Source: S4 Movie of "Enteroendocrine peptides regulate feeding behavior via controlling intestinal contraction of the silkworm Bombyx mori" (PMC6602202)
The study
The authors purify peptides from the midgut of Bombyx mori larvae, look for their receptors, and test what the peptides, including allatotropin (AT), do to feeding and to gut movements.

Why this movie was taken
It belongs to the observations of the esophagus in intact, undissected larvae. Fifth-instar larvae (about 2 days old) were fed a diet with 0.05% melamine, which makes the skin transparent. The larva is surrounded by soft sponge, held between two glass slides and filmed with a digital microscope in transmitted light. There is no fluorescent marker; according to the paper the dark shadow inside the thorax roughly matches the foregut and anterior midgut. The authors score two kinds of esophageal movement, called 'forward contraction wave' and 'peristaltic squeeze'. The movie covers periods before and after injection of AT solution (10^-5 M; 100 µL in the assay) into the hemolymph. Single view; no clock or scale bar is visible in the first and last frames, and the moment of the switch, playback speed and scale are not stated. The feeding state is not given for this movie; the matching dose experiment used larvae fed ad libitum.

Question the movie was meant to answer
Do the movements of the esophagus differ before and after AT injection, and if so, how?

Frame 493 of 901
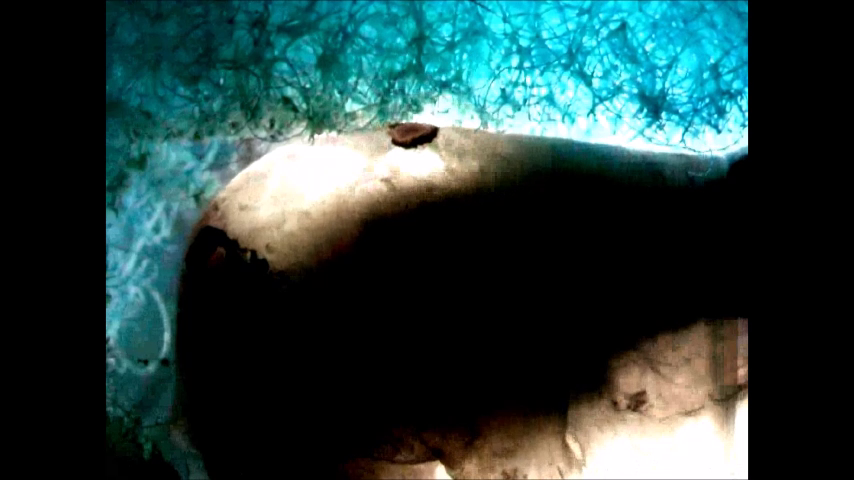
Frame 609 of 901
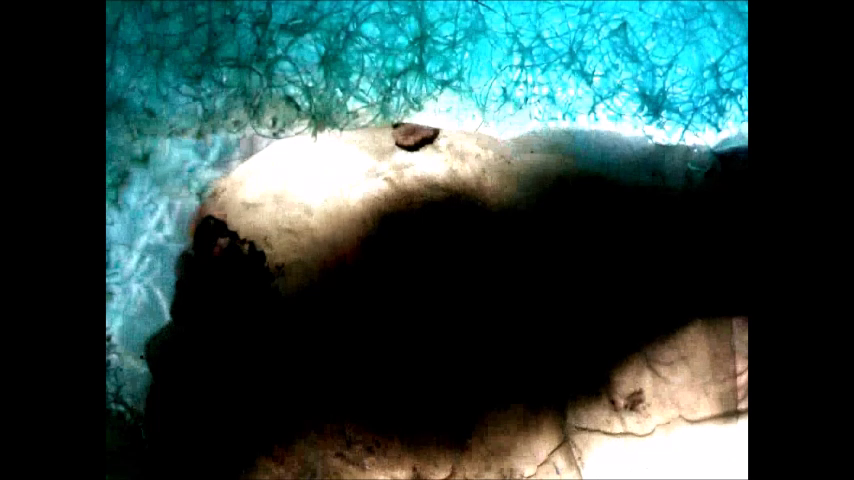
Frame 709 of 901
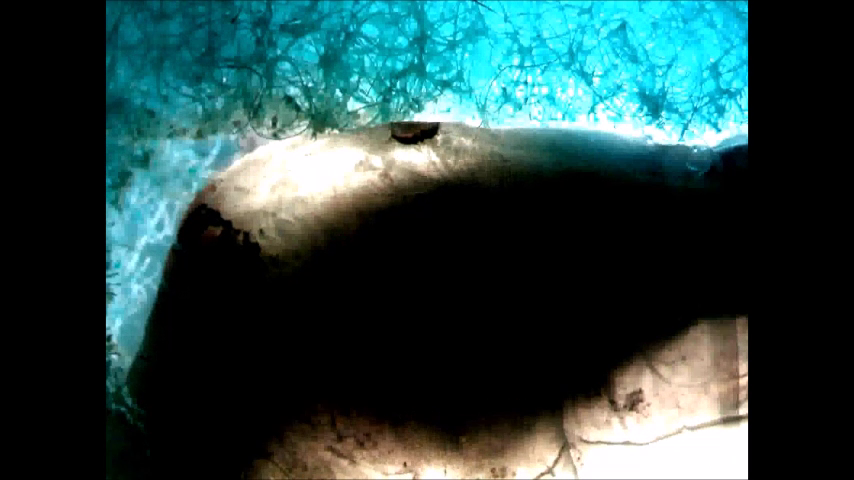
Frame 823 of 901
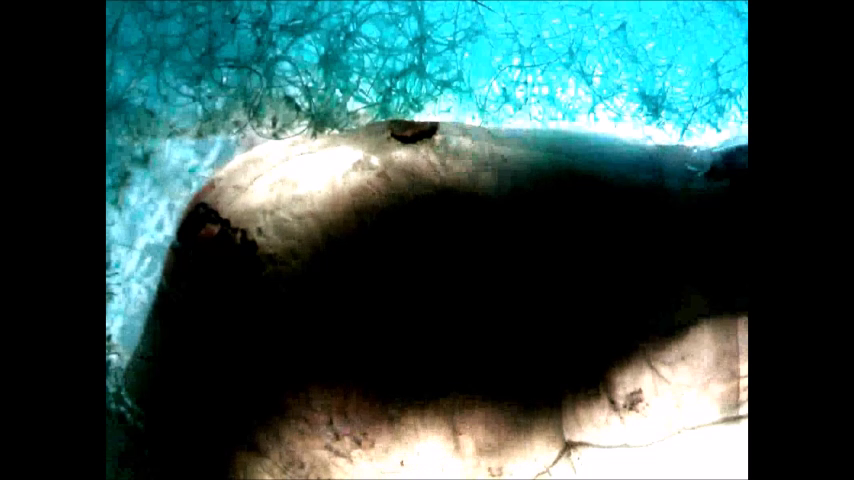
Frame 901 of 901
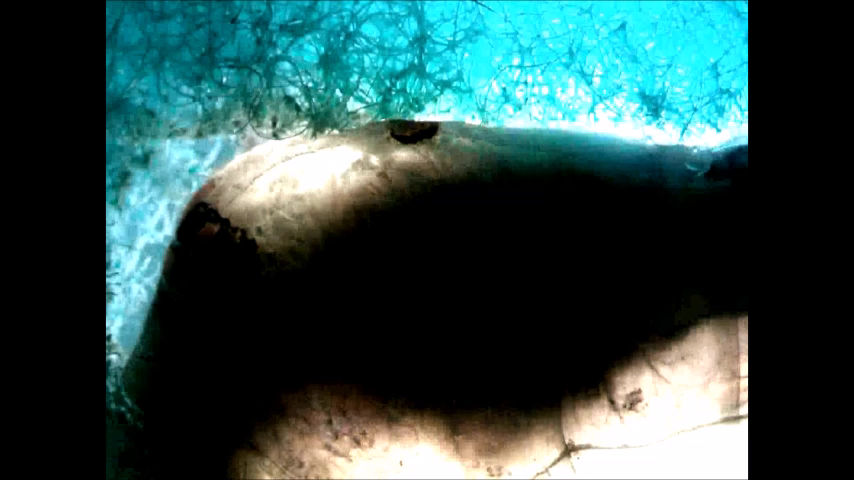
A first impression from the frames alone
The rhythm changes from one wave about every 44 frames to strong squeezes about every 68 frames with weak ones between. Seen (measured in the notes): early dorsal clefts recur every 38-50 frames. Late full squeezes come near 687, 751, 819 and 887, with weak narrowings near 665, 799 and 860. The weak ones were timed near the head, late in a wave's course. They could therefore have started roughly midway between strong ones, or they could be separate waves confined to the anterior gut. Inference: this looks more like a strong-weak alternation, or a 2:1 mismatch between a rear and a front contraction zone, than simple slowing. A peptide or stretch could produce this by changing excitability or refractory time. Counting only strong waves would give 'slower'; counting all would not. Allatotropin is a candidate cause, but the injection time is not visible.

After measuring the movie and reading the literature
Late "slow" gullet rhythm hides weak waves
Late in this film of one silkworm larva, weak head-ward gullet waves still run in 3 of the 4 gaps between strong ones, so the apparent slowing is largely a matter of which waves are counted; uneven waves were already present at the start.

Three things speak against a strong claim and come first. A blind test of alternation late in the film gives 0.72-0.76 turning points where random order gives 0.67. One expected weak wave, near frame 717, is not seen, and without that slot the late alternation test fails. Injection time is unmarked and there is no saline film, so nothing here tests allatotropin.

What is seen is narrower. I traced the upper and lower edges of the gut shadow in one larva. Late in the film five strong waves pass mid-esophagus near frames 613, 687, 750, 818 and 887. In 3 of the 4 gaps a weak wave also passes (about 650, 782, 851). Two of these were followed along the ventral edge from the rear toward the head, e.g. frame 775 at x=540 to 801 at x=400. Sponge and skin marks are still then. They are real travelling waves, not twitches near the head.

The first reader's change from 44 to 68 frames compares unlike counts: all waves early, strong waves late. Counting all waves, the interval is about 44 frames early and 34-39 late. The wave train has not obviously slowed. What grew at mid-esophagus is the difference in size: at x=490 waves were nearly equal early (42-50 pixels) and very unequal late (45, 9, 44 pixels).

Inequality is not new, however. At the rear it was there from the start: 4, 49, 8, 45, 11 pixels in frames 29-203. With only five waves this could arise by chance about one time in four (turning points 25/26 dorsally but 10/19 ventrally, across dependent positions). S3, where no injection is mentioned, shows short uneven runs but chance-level order, 84/118.

So the reader is right that counting strong waves alone gives a false 'slower'. A strict strong-weak alternation, or 2:1 response of a rear zone, is possible (35%) but not shown. Refractory muscle, neural gating, stretch and peptide are all untested. Falling dorsal amplitude may partly be body roll or lighting, as ventral strong waves do not shrink.

The paper plots only counts per minute (Fig 6) and does not describe alternation. Its Fig 5C shows dissected pharynx contractions shrinking after another peptide. Waxing, waning and dropped gut waves are known in mammalian intestine, and rate and amplitude separate in locust foregut. What is left as new is a small case in one caterpillar.

Decisive test: width maps over minutes, saline versus allatotropin, logged injection, interval and amplitude scored separately and blind.

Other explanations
1. Irregular amplitude, not strict alternation. For: blind late turning points 0.72-0.76 versus 0.67 by chance; S3 0.71; empty slot 717. Against: at x=520 dorsal all 20 triplets of 22 hand-listed slots alternate at two of three thresholds (permutation p ~0.04), but that position was one of four and the list includes slot 717. About 45%.
2. True slowing of the wave generator. For: strong waves further apart, one empty gap. Against: weak travelling waves in 3 of 4 gaps. About 15%.
3. Weak waves confined to the front (first reader's option). Against: two late weak waves followed from x=500-540 to x=400. About 8%.
4. Two separate rhythms, the paper's forward wave and peristaltic squeeze. Against: squeezes at 5-6/min would be 300-360 frames apart at an assumed 30 frames/s; strong waves are 63-74 apart. Playback speed is unstated. About 10%.
5. Lighting or body roll. Sponge brightness drifts 99 to 127. Peaks persist after normalisation, but the dorsal loss of amplitude may be partly roll: ventral strong waves at x=490 are 15-25 px late versus 5-25 px early. Likely for part of the amplitude trend, unlikely (5%) for the weak waves.
Rivals overlap, so figures need not sum to one.

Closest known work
Nearest opened: PMC6602202 (source): same movements, counted only; new here is that the late film still contains weak travelling waves and that wave size was uneven from the start.
PMC7494877 (opened, passages): mammalian small intestine; contraction amplitude waxes and wanes and waves drop out where coupled oscillators lose step. Same kind of pattern, including a dropped wave; vertebrate, nerve-blocked tissue.
PMC3429060 (opened, passages): locust frontal and hypocerebral ganglia each generate foregut rhythms; cites octopamine raising foregut contraction frequency while reducing amplitude. Same separation of rate and amplitude; different insect and modulator, no alternation.
PMC7889077 (opened, passages): integer coupling of crab pyloric and gastric mill rhythms (~10:1). Similar locking idea, not gut-wall waves.
PMC7969788, PMC8539281 (search abstracts only, not opened): cardiac alternans.
Ten title-and-abstract searches found no paper on strong-weak alternation in an insect foregut; that is a limited search.

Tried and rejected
High-pass kymographs can create side bumps, so peaks were recounted on unfiltered traces. Repeated frames are a regular refresh pattern; the 227-233 event is a blurred jolt, not a proven cut or injection. Lighting jumps (e.g. 595, 739-743, 759) led to renormalised edges. Column-brightness kymographs of S4 were dominated by lighting and dropped. My earlier claim of alternation throughout, put at about 50%, was lowered after the blind turning-point test. Alternation at the front is not significant: all 12 whole-movie and late tests at x=400 have p above 0.15. At x=490 early, p = 0.29-0.68.

